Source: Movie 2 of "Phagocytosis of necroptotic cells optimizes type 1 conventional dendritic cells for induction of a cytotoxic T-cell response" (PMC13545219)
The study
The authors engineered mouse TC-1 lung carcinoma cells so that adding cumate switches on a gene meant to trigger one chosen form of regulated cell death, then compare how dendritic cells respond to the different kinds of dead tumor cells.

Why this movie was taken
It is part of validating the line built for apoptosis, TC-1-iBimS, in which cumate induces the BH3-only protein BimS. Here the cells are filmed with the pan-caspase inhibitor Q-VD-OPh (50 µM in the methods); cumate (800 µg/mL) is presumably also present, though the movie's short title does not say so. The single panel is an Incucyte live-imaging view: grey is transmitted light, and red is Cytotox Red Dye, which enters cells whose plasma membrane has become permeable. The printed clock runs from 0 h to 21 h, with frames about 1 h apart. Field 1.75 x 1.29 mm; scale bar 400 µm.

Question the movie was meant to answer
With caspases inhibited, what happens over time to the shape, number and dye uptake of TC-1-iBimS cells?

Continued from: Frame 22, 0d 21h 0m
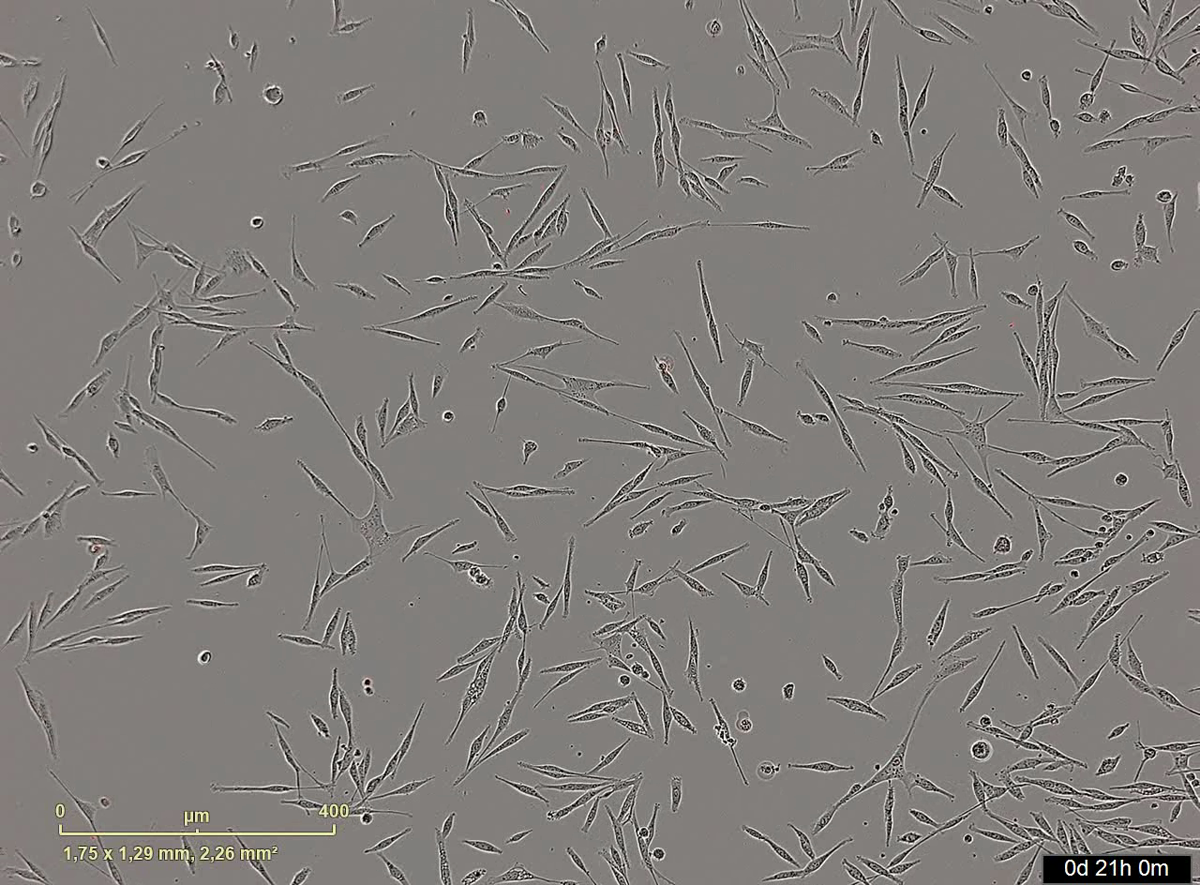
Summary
Cumate is meant to make TC-1 carcinoma cells produce BimS. From other work, Bim activates BAX and BAK and inhibits the pro-survival BCL-2 proteins, so mitochondria become permeable (PMC6980855); cytochrome c then activates the caspases that dismantle the cell. Q-VD-OPh blocks only those caspases. At 0 h the cells were mostly spread and subconfluent, and almost all excluded Cytotox. From 3 to 12 h they kept crawling, and most round cells became doublets whose daughters flattened within about one to two hours, while the area they covered rose from about 23% to 32% of the field. It then stayed near 30%. One cell that rounded at 4 h never divided, ballooned from 7-8 h, stained faintly at 12 h and more clearly by 15 h. From 15 h several more cells rounded and stayed round for hours; one ballooned at 18 h without dye, and a second swelled and took up a trace by 21 h while its neighbour broke into small bodies. Most cells were still anchored and some still dividing at the end. Adhesion, motility and division, all of which need ATP, therefore lasted through the film. Mitochondrial state and BimS level were never visible.

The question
With caspases inhibited, most cells keep a spread, spindle-like shape; their length and slenderness do not change measurably. Covered area grows by about a third and then levels off (cells were not counted individually), and dye-positive bodies stay between about 4 and 9 throughout. No wave of shrinkage, blebbing or fragmentation occurs. The movie answers the descriptive question clearly: compare 0, 12 and 21 h. The paper's companion films supply the contrast. Without an inhibitor, dye-positive bodies of the same line rise from 3 at 0 h to about 77 by 6 h and 220 by 12 h; with an MLKL inhibitor they still rise, from about 11 to 130 by 21 h. Survival here therefore fits caspase-dependent killing well. Cumate and equal BimS induction in this well are assumed rather than shown, and there is no caspase readout. Death delayed beyond 21 h is untested, and intact membranes do not prove intact mitochondria or long-term survival.

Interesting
1. Growth in covered area stops after 12 h, and from about 15 h cells accumulate that round up and do not divide or re-spread. This could be mitotic delay, weakening adhesion as mitochondria fail, or crowding and medium effects. The individual fates are clear, their cause is not. Count mitotic duration and division rate with and without cumate under Q-VD-OPh, alongside cytochrome c localization and ATP.

2. One very large flat cell rounded at 2-3 h to a sphere about 25 µm across, against roughly 17 µm for ordinary round cells, split into two by 5 h, re-spread as one broad sheet by 9 h, and a giant sphere formed there again at 21 h. Polyploid mitosis with failed cytokinesis is plausible; ploidy and nuclei are unseen. Film longer with a histone reporter and measure DNA content, including in uninduced cells.

3. At least three cells ballooned, two of them late and in one neighbourhood of vacuole-filled spindles, with slow, weak or no dye uptake; another nearby fragmented despite the inhibitor. From other work, death after mitochondrial permeabilization without caspases can have necroptotic features driven by TNF (PMC6610339). Incomplete caspase block or background death would also fit, and ballooned remains occur without the inhibitor too. Confidence in mechanism is low. Count such cells with and without cumate, stain for phospho-MLKL and cleaved caspase-3, and test MLKL or RIPK1 inhibitors and BAX/BAK knockout.

